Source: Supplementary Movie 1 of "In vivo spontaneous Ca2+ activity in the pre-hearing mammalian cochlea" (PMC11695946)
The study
The authors surgically open a small window in the bone over the apical coil of the cochlea in anaesthetised young mice, before hearing begins, leaving the membranes that seal the cochlear partition intact. They use two-photon imaging to study calcium in inner hair cells, supporting cells and nerve terminals.

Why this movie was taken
It is part of the basic description of inner hair cells in the live animal. The mouse is 6 days old and expresses the calcium sensor GCaMP6f (grey, brighter when calcium rises) through a hair-cell Cre driver (the movie legend says Atoh1-Cre; the related figure says Myo15-Cre). No stimulus is described. Two strips show the same recording: top, original; bottom, processed (smoothed, drift-corrected, out-of-focus frames replaced). Apparent freezes are replaced frames, for example from breathing. The printed clock runs from 0 to 241 s; playback is 3x. Scale bar 10 µm.

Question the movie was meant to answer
Does calcium in the inner hair cells change over time without a stimulus, and if so, in which cells, when and for how long?

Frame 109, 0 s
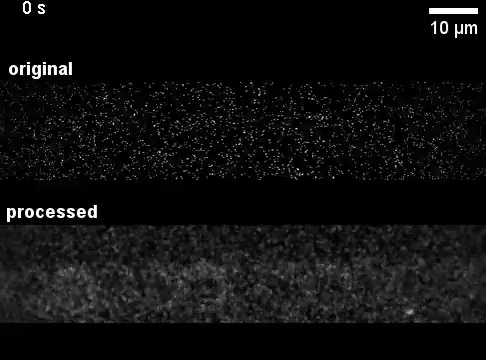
The inner hair cells are the cochlea's primary sensory cells, standing in a single row along the spiral. At postnatal day 6 the mouse is still about a week from hearing, so sound is not expected to drive them. Work largely on isolated cochleae shows that immature inner hair cells nonetheless fire calcium action potentials through CaV1.3 channels, releasing glutamate from ribbon synapses onto spiral ganglion afferents. Potassium channels end each spike, while ATP-triggered potassium release from neighbouring supporting cells, resting transduction current and cholinergic efferents adjust the firing. This patterned activity is thought to help refine auditory circuits. The recording asks whether such activity occurs in the living animal, with the blood supply and the membranes sealing the cochlear partition intact. GCaMP6f should report bursts or sustained calcium rises better than single spikes.

At the start the hair cells are probably near resting calcium: the original strip holds only scattered photons, and the processed strip shows a faint, patchy band with no cell standing out. The field spans about 100 µm, room for roughly ten inner hair cells, but their borders cannot yet be drawn. The slightly brighter patches could reflect uneven sensor expression, focus or modest calcium differences, and one small bright spot is too isolated to call a cell's response.

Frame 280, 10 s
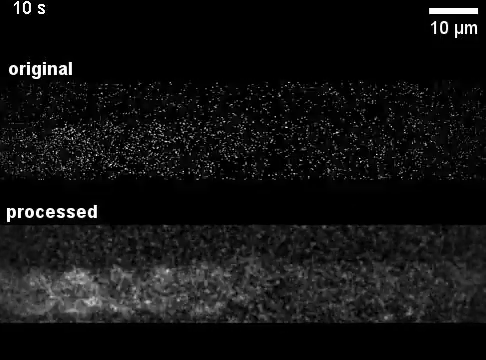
A group of neighbouring inner hair cells has just raised its calcium without any described stimulus. For about 9 s the row stayed near its starting level; then, within about a second, GCaMP6f brightened over roughly 50 µm at one end of the row, perhaps six cells. The rise is strongest in the first three cells, nearly doubling their signal, and fades along the row, with the fifth and sixth only starting to brighten while the remaining cells stay dim. The original strip also gains signal there, so smoothing did not create it. A local focus shift remains possible, and a later fall in place would argue against it.

The likely source is a burst of calcium action potentials through CaV1.3, summed by the sensor. Neighbours rising together suggests a shared trigger, probably potassium released by adjacent supporting cells, as in isolated cochleae. This movie cannot test that, because the sensor is targeted to hair cells. Whether activity spread cell to cell or began together is also unresolved.

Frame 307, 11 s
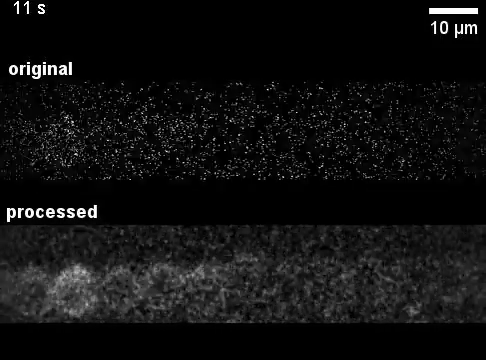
The group has reached its calcium peak and is now recovering, so this is a brief, shared transient rather than a sustained rise. Within about a second GCaMP6f brightened further, resolving about six inner hair cells over 50-55 µm, then faded in place while the rest of the row stayed dim. This fall makes a focus shift less likely. The dim cell centres probably mark nuclei, from which this sensor is largely excluded.

The cells farther along the row caught up with those at the starting end, suggesting staggered recruitment, although unequal rates of rise would look similar. They also recover unevenly: the second cell from the end remains brightest after its neighbours dim. Each cell therefore probably fires its own burst under a common drive. As firing stops, CaV1.3 channels would close, and calcium buffering and plasma-membrane pumps would lower calcium; GCaMP6f's own off-rate limits how precisely the decay can be timed.

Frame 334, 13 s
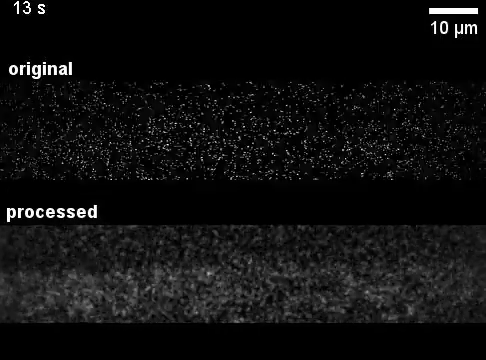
The active group has finished recovering: its inner hair cells return close to starting calcium by 13 s, putting the whole shared transient at roughly 3-5 s. The second cell from the end is the last to recover. It still stands out at 12 s, then GCaMP6f fades within about a second into the same faint band as its neighbours. The fade in place further favours a calcium change over a focus shift.

The lag probably reflects a larger calcium load, a few extra spikes or slower extrusion in that cell. GCaMP6f usually unbinds calcium in a fraction of a second, so the sensor alone is unlikely to explain it, although temporal smoothing could lengthen the tail.

The cells farther along the row show no clear rise, only patches within the noise, so the event stayed local. That fits a trigger of limited reach, such as potassium released by nearby supporting cells, but does not identify it.

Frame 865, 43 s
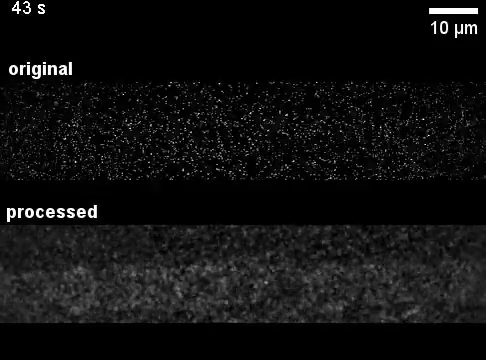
The inner hair cells are quiet again: over these 30 s no cell or group rises clearly above the faint band, and the patches within it change no more than the noise does. The cells that fired near 10 s look no brighter than those that stayed dim, so the burst left no visible lasting calcium load. This suggests that extrusion and buffering have cleared the calcium, and argues against a sustained rise from injury.

The activity therefore looks intermittent, a few seconds of shared calcium entry followed by a much longer lull. The cells may be silent, held below CaV1.3 threshold by resting potassium currents, or firing isolated spikes too small for GCaMP6f to reveal in this noise. If supporting cells supply the trigger, the lull could simply be the wait for their next release, as in isolated cochleae, but they are unlabelled here. A rise lasting only a second or two could still have been missed.

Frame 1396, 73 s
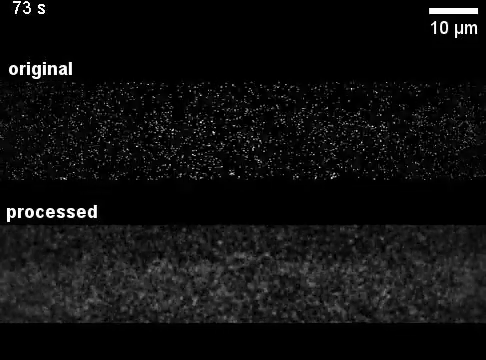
The inner hair cells remain quiet, with no cell or group brightening clearly above the faint band between 43 and 73 s. The lull since the burst near 10 s has therefore stretched to about a minute, although an event as brief as that one could have slipped between the moments examined.

The quiet spans the whole row, so the cells that fired earlier show no sign of an early repeat, and the others have not yet visibly taken a turn. A minute is far longer than the spike-by-spike recovery of potassium and calcium channels, so refractoriness is unlikely to explain it. More probably the cells are waiting for their next depolarising trigger, or firing sparse spikes below what GCaMP6f can reveal here. Anaesthesia or efferent inhibition could also lower their activity. The steady, dim baseline argues against slow calcium overload, but only another burst would show that the cells are still excitable.

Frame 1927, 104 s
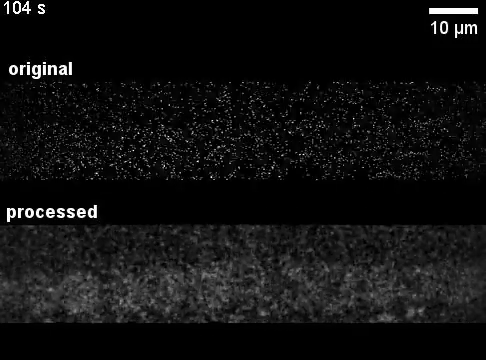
The inner hair cells stay quiet for most of this interval, and no group rises, so the lull in shared activity has lasted about 90 s. One cell just past mid-row may be an exception: near 86, 95 and 99 s its GCaMP6f signal gains about a fifth, each time for well under a second or little more, with a faint ring at its position. The original strip supports these gains only weakly, so they are hints rather than established events.

If real, they probably reflect one or a few CaV1.3 spikes in a cell resting close to threshold, a scale of activity that GCaMP6f barely reveals here. Their confinement to one cell would fit intrinsic firing better than a drive shared by neighbours. The slightly stronger signal at 104 s is different: it appears along nearly the whole row at once, is gone within about half a second, and resembles other brief row-wide flickers, so it is probably a small focus change, not calcium. The long wait fits an occasional external trigger better than a regular pacemaker common to the row, but one burst cannot establish a rhythm.

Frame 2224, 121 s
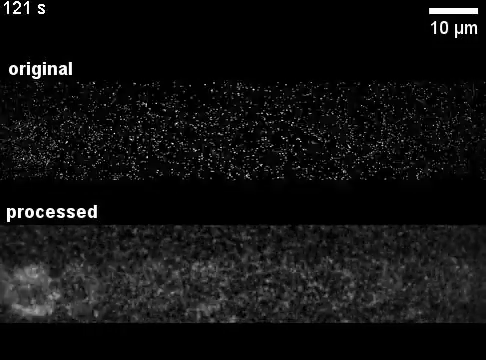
Single inner hair cells are now raising calcium, in contrast to the shared burst near 10 s. At 106 s the fifth cell, near the middle of the row, roughly doubles its GCaMP6f signal across about 10 µm while its neighbours stay dim, and by 107 s it is back in the faint band. The original strip gains photons at the same cell, so processing did not create this rise of about a second. The row is then quiet until 121 s, when the first cell, some 35 µm away at the edge of the field, nearly doubles its signal around a dim centre, probably its nucleus. The original strip brightens there too.

Each cell is probably firing a short burst through its own CaV1.3 channels. The trigger could be intrinsic, with the cell drifting past threshold, or a potassium release too small to recruit neighbours. The 106 s rise shows that one cell can fire without them; in other live pups, single-cell transients were likewise taken as evidence for intrinsic firing (PMC7618385). The edge cell may be alone or the first of a group, and its recovery and any partners outside the field remain unseen.

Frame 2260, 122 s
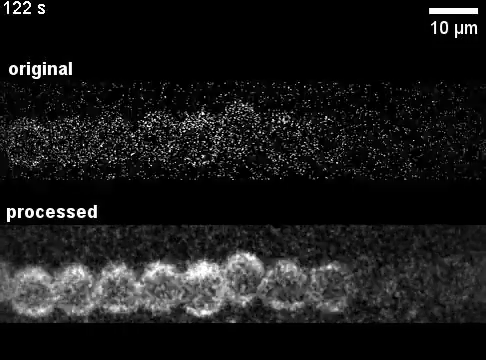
A second shared burst is under way, led by the first cell, at the same end of the row as the burst near 10 s. In under two seconds GCaMP6f rises in the first five inner hair cells, then the sixth, then the seventh and eighth, reaching about 70 µm. The last three stay dim. Each active cell shows a cytoplasmic ring around its probable nucleus, and the original strip brightens too, in the same order for the sixth to eighth cells.

Recruitment broadly progresses along the row, but the fifth cell is brighter than the third and fourth early on. A strict hair-cell-to-hair-cell relay therefore looks less likely than a spreading external depolarisation that opens CaV1.3 channels as each cell crosses threshold. Potassium from unlabelled supporting cells remains the leading candidate, although in isolated cochleae about a third of shared bursts occurred without a supporting-cell wave, perhaps through potassium leaving the hair cells themselves (PMC6077211). The front covers roughly 40 µm/s, though replaced frames blur the timing. A large supporting-cell wave in another living pup from this study widens along the row at several tens of µm/s, so that source is fast enough. The activity may have begun outside the field.

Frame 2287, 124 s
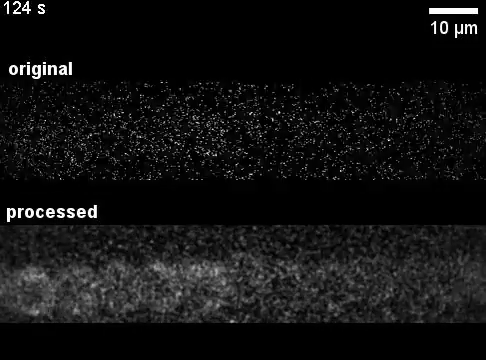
The second shared burst is ending, and the inner hair cells recruited last are among the first to recover. At 123 s the sixth to eighth cells lose most of their GCaMP6f signal, while the first and the third to fifth stay bright. By 124 s a weak ring in the first cell, still a little over a third of its peak, and a faint patch over the third to fifth remain, almost 4 s after onset. The fade in place again favours calcium clearance over a focus shift.

A pulse sweeping along the row should release the first cells first. Instead, the active zone expands and then shrinks back toward the leading cells: signal stays above half-peak for about 3.4 s in the first cell but only about 1 s in the sixth to eighth. That fits a graded depolarisation, probably from potassium, which keeps cells near its source above CaV1.3 threshold longest and gives distant cells only a brief burst. The second cell, however, dims as early as the distant ones, so spike number, excitability or calcium extrusion probably also differs between cells.

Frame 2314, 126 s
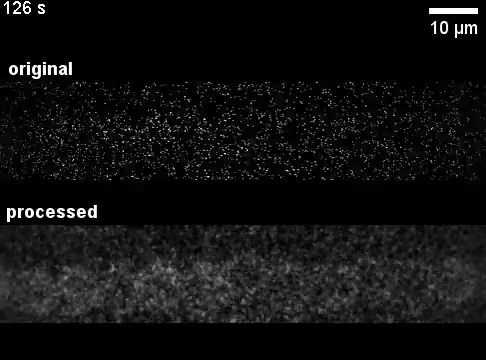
The inner hair cells have almost finished recovering from the second shared burst. The weak ring of GCaMP6f that still outlined the first cell at 124 s loses its shape within about a second, and by 126 s no cell clearly stands out. A trace of extra signal, probably a small calcium tail of 15-20% above rest, remains over the first and fourth cells. Counting from the first cell's rise at 121 s, the event has lasted about 5 s.

The cells probably stopped spiking once the depolarising drive fell, leaving buffers and plasma-membrane pumps to clear the remaining calcium. If the drive was potassium, uptake by supporting cells and diffusion probably ended it, but neither can be seen here; in isolated cochleae, shrinkage of the supporting cells widens the extracellular space and speeds that dispersal (PMC7015667). No cell visibly fires again, so any remaining depolarisation is too weak to sustain a detectable burst. As after the first burst, the return towards baseline argues against accumulating calcium overload.

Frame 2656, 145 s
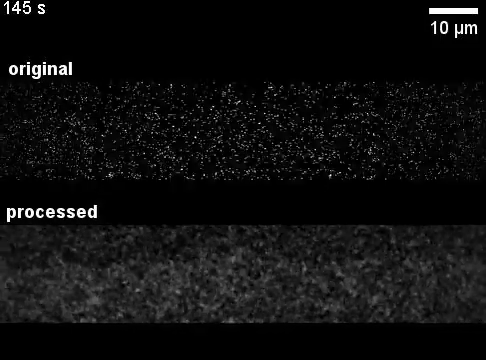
Most inner hair cells are quiet again after the second shared burst, but one at the far end of the row, the eleventh, raises calcium weakly twice. Near 133 and 136 s its GCaMP6f signal gains about 25-30%, drawing a faint ring in the same place each time and fading within about a second, while its neighbours stay in the band. The original strip hints at both rises. The tails over the first and fourth cells clear by about 127 s.

This cell took no visible part in the second burst, so its small rises are not a late echo of that event within the visible row. It is probably firing a few CaV1.3 spikes by itself, or at the margin of activity beyond the field's edge. The cells that did burst show no repeat for about 20 s: their drive has probably fallen below what CaV1.3 channels need for a detectable burst, and they await another trigger. Residual depolarisation that keeps calcium channels inactivated is possible, but calcium alone cannot reveal it. Sparse single spikes could still have been missed.

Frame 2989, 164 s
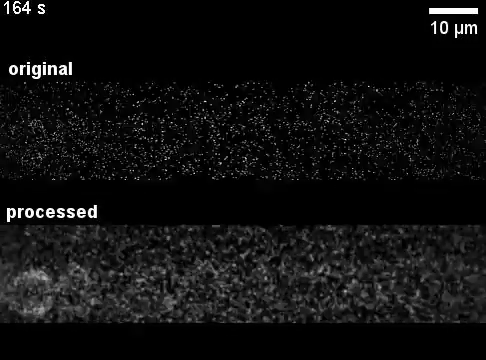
Individual inner hair cells raise calcium at two moments in this interval without recruiting the row so far. Near 153 s GCaMP6f gains about 70% in the eighth cell, counting from the end that led the second shared burst, and about 25% in the fifth, some 26 µm away; both fade within about 1.5 s while the two cells between them stay dim. The original strip gains photons over the eighth cell too. A cell cut by the far edge of the field may also brighten near 156 s. By 164 s the first cell roughly doubles its signal, forming a cytoplasmic ring about 9-10 µm across around its probable nucleus, in the original strip as well. Its immediate neighbour gains little, no more than scattered light could give.

These cells have probably crossed threshold for short CaV1.3 bursts. Two separated cells firing at once argues against a hair-cell relay; they may share a weak drive that only excitable cells answer, or coincide by chance. The fifth also fired alone at 106 s, so it may rest close to threshold. The first cell could be leading a third shared burst, as at 121 s, or firing alone.

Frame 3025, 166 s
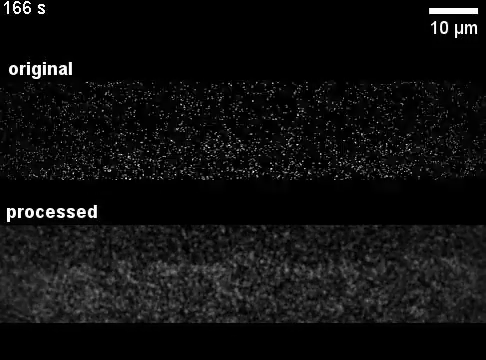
The inner hair cell at the end of the row has already recovered, and no third shared burst follows. Its GCaMP6f ring loses definition by 165 s, leaves a faint glow over the cell, and merges into the band by 166 s. From onset near 163 s the whole rise lasted only about 2 s. The original strip shows the tissue shifting at 166 s, but the ring had already faded, so that movement is unlikely to explain the loss.

No other cell forms a ring. The immediate neighbour keeps only a weak patch, no stronger than others along the row, so its participation remains unproven. The event therefore looks solitary within the field, like that at 106 s, although partners beyond the edge could have fired.

Probably one cell fired a short CaV1.3 burst and then cleared its calcium. Whether it crossed threshold through its own excitability or a small, local potassium release cannot be told here. Either way, one cell's burst was not enough to recruit the row.

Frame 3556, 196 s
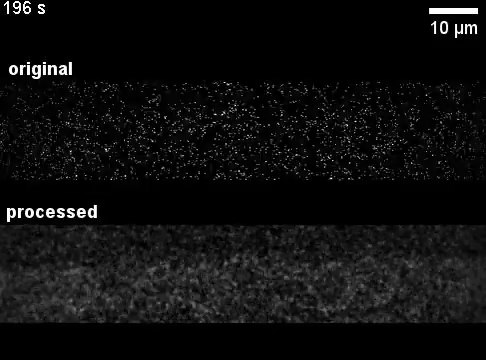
The inner hair cells are quiet again after the solitary rise near 164 s: from 166 to 196 s GCaMP6f stays in the faint band and no cell brightens convincingly. Weak patches come and go within the flicker. At 196 s, faint curved outlines toward the far end of the row hint at one or two cells, but they are too dim to count as a response without a further rise.

The cell that fired at 164 s leaves no lasting calcium load and has not visibly repeated, so its burst probably reflected a passing threshold crossing rather than a lasting rise in excitability. About 75 s have passed since the second shared burst began, still less than the roughly 110 s between the first two, so this wait does not show that the shared drive is failing. The cells are probably below the threshold for a detectable CaV1.3 burst; sparse spikes or a rise of a few seconds could have been missed.

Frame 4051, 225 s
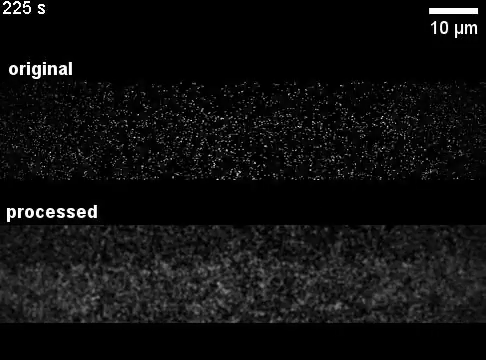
The inner hair cells remain quiet: from 196 to 225 s no cell forms a GCaMP6f ring, and weak patches come and go within the flicker. The faint outlines toward the far end at 196 s did not strengthen, so they give no evidence of a response. The coarser speckle at 210 and 225 s extends beyond the row, so it reflects noise rather than calcium.

About 60 s have passed since the solitary rise, and about 104 s since the second shared burst began, nearly the roughly 110 s between the first two. The shared drive is therefore not overdue, and two bursts cannot define a rhythm anyway. The cells are probably still waiting below the threshold for a detectable CaV1.3 burst, with no sign of calcium building up. A shared burst of 4-5 s would probably have been noticed, but sparse spikes or a brief solitary rise could have been missed.

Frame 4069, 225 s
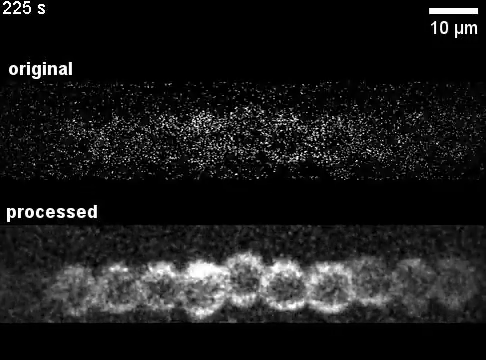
A third shared burst has begun, recruiting all but one of the whole inner hair cells in view. Within one clock second, ten neighbours over nearly 90 µm, the second to the eleventh, show GCaMP6f rings around their probable nuclei. The fifth to eighth are strongest, more than tripling their signal, and it falls off toward both ends. The original strip brightens around the middle first, then farther out. The processed strip was briefly held, so its sudden jump exaggerates the speed.

The first cell, which led the second burst and fired at 164 s, stays dim. It has shown that it can fire, so it probably lies beyond this drive's reach. The others probably share a depolarisation centred beside mid-row that opens CaV1.3 channels, with potassium from supporting cells still the leading candidate. This central onset argues against one fixed starting point at an end. Dimmer flanks may mean fewer spikes or later recruitment. Cells that sat out earlier shared bursts can evidently respond, so they probably lacked sufficient drive then.

The three onsets are roughly 104-111 s apart, but two intervals cannot establish a rhythm. Recovery is still unseen.

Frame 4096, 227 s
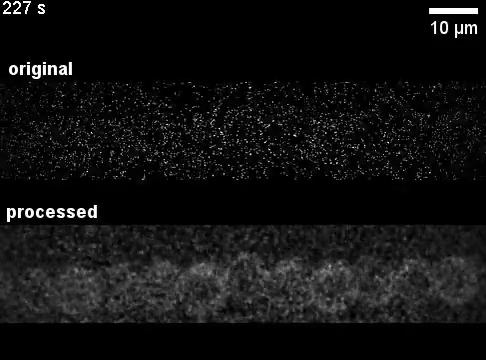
The third shared burst is nearly over, and its inner hair cells recover in sequence along the row. GCaMP6f falls to half its peak after about 1 s in the second to sixth cells, but the seventh to eleventh take progressively longer, almost 2 s at the far end. At 226 s the eighth cell keeps the clearest ring, and it and the cells beyond still hold most of their peak signal. By 227 s only faint outlines remain, perhaps a small calcium tail. The original strip loses signal in the same order, supporting a real decay. The first cell stays dim throughout.

The cells started almost together but stopped at different times, so the depolarising drive probably lingered toward the far end, for example as potassium spread or cleared more slowly there. Slower calcium extrusion in those cells is an alternative. Signal was highest mid-row yet lasted longest at the far end, so the strength and duration of firing need not peak in the same place. This is the widest event, yet each cell's rise is shorter than in the leading cells of the second, so reach and duration need not scale together.

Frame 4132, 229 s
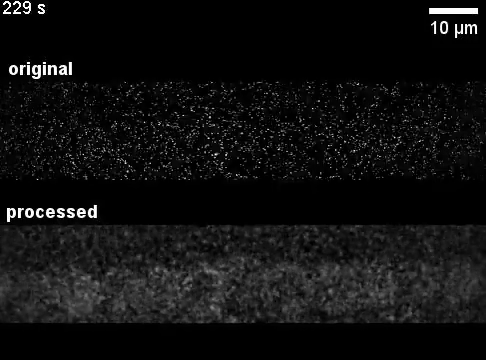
The inner hair cells complete their recovery from the third shared burst. The faint GCaMP6f outlines still present at 227 s lose their shape over about a second. A weak curved outline near the eighth cell may persist into 228 s, but by 229 s no ring stands out. The tissue shifts briefly in the original strip at about this time, after most of the outlines had already faded, so movement is unlikely to explain the loss.

Including this tail, the event lasted about 4 s, close to the first shared burst and shorter than the second. Probably firing had largely stopped by 227 s, and buffers and plasma-membrane pumps cleared the remaining calcium.

The remaining patches are no stronger than the flicker, so they are not evidence of renewed firing. Even when ten of the eleven whole cells in view were recruited, the activity ended by itself and left no visible calcium load.

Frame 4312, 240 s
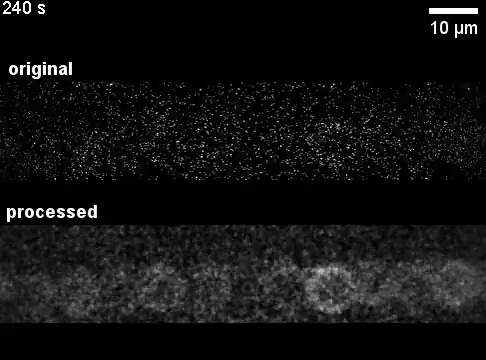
Inner hair cells are raising calcium together again after about 10 s of quiet, only about 15 s after the third shared burst began. By 240 s GCaMP6f nearly doubles in the eighth cell, drawn as a roughly 10 µm ring around its probable nucleus, and gains about 75% in the eleventh, some 25 µm farther on. The seventh, ninth and tenth gain 30-40%, more than scattered light gave the neighbours of solitary cells, so they probably join weakly. A cell cut by the far edge brightened up to a second earlier. The fourth, about 35 µm back along the row, shows a fainter outline. The original strip clearly supports the eighth and eleventh cells.

This is probably a weaker shared event at the far end, perhaps led from outside the field: a modest depolarisation, again probably from potassium, that drives excitable cells to CaV1.3 bursts and others to a few spikes. The dim fifth and sixth cells argue against a simple relay to the fourth, which may be firing independently. Cells that took part in the third burst can evidently fire again within about 15 s. This short wait weakens the spacing of the first three shared bursts as evidence for a regular pacemaker.

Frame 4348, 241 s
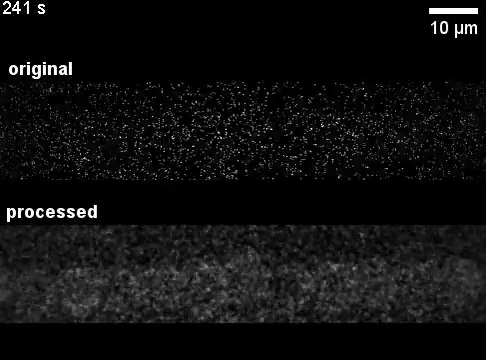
The inner hair cells that rose at 240 s have recovered, ending a brief, weak shared event. The GCaMP6f ring in the eighth cell fades in place over about a second, the cells toward the far end fade alongside it, and by 241 s only patches within the flicker remain. The whole rise lasted about 2 s. The eleventh cell peaked as high as in the third burst but stayed above half-peak for about 1 s instead of 2, so a longer drive, rather than intrinsically slow calcium clearance, probably explains its late recovery then.

Over four minutes, then, these cells change calcium without a described stimulus. Three strong shared bursts of about 3-6 s recruited six, eight and ten neighbours, and a weaker one involved about five. Smaller rises came in one cell near 106 and 164 s, in two separated cells near 153 s, and weakly in a far-end cell near 133 and 136 s. Long lulls and full recovery suggest intermittent developmental activity rather than injury. Supporting-cell potassium remains the likely but untested drive for the shared bursts, and any glutamate release onto afferents is unseen.

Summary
Inner hair cells in this living, prehearing cochlea stay near resting calcium for most of four minutes, broken by brief rises without any described stimulus. Near 9-13 s six neighbours at one end of the row brighten and recover. From 121 to about 127 s eight are recruited from that same end, and the farthest recover early. From 225 to 229 s ten brighten, strongest mid-row, while the cell that led the second burst stays silent; recovery then runs toward the far end. Near 240 s about five far-end cells brighten more weakly. Smaller rises appear in one cell near 106 and 164 s, in two separated cells near 153 s, and weakly in a far-end cell near 133 and 136 s. Calcium returns to the faint baseline each time.

In isolated cochleae, CaV1.3 action potentials produce such rises, and potassium released by supporting cells drives neighbours together, although about a third of shared bursts occurred without a supporting-cell wave (PMC6077211). In other live pups, supporting-cell waves synchronise inner hair cells (PMC7618385). The same probably happens here: a local depolarisation lets several cells fire bursts, then fades, and buffers and pumps clear the calcium. Supporting cells, voltage and glutamate release were not visible, so the drive and the output remain inferred.

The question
Yes, calcium changes without a described stimulus. GCaMP6f rings mark six inner hair cells at 10-11 s, eight at 121-123 s and ten at 225-226 s. These events last about 3-6 s, but each cell stays above half-peak for only about 1-3 s; recovery is complete by about 13, 127 and 229 s. A fourth, weaker shared event near 240 s lasts about 2 s. Single cells roughly double their signal for 1-2 s at 106 and 164 s, and the eighth and fifth cells rise together near 153 s; the original strip supports the 106 s and 164 s rises and the eighth cell's rise. The far-end rises near 133 and 136 s are fainter. Baseline frames such as 73 and 241 s show the contrast. Replaced frames and noise limit exact timing, and sparse single spikes could be missed. One recording cannot establish typical rates.

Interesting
First, the shared bursts differ in place and pattern: the first two favour one end, the third is strongest mid-row and spares the cell that led the second, and the fourth lies toward the other end. This could mean several trigger sites along the row. Confidence is moderate, because frames were replaced and some sources may lie outside the field. Supporting-cell waves in another pup from this study span about 10-130 µm and last about 2-7 s, a range that fits these groups. Imaging both cell types together, with and without P2RY1 block, would test it.

Second, single cells sometimes rise without recruiting neighbours, and at 153 s two cells rise with dim cells between them. Intrinsic firing or a very local potassium release could explain this. Confidence is high that the 106 and 164 s rises are real and solitary within the field, but low about their cause. If such rises persist when P2RY1 or TMEM16A is disabled, intrinsic firing is favoured.

Third, neighbours recover unevenly, but not always in the same order: the second cell recovers last in the first burst yet among the first in the second, and the far-end cell recovers about twice as fast near 240 s as at 226 s from a similar peak. Differences in local drive and spike number therefore look more likely than fixed differences in calcium extrusion. Confidence is moderate, from few events. Recording voltage with calcium would separate firing from clearance.

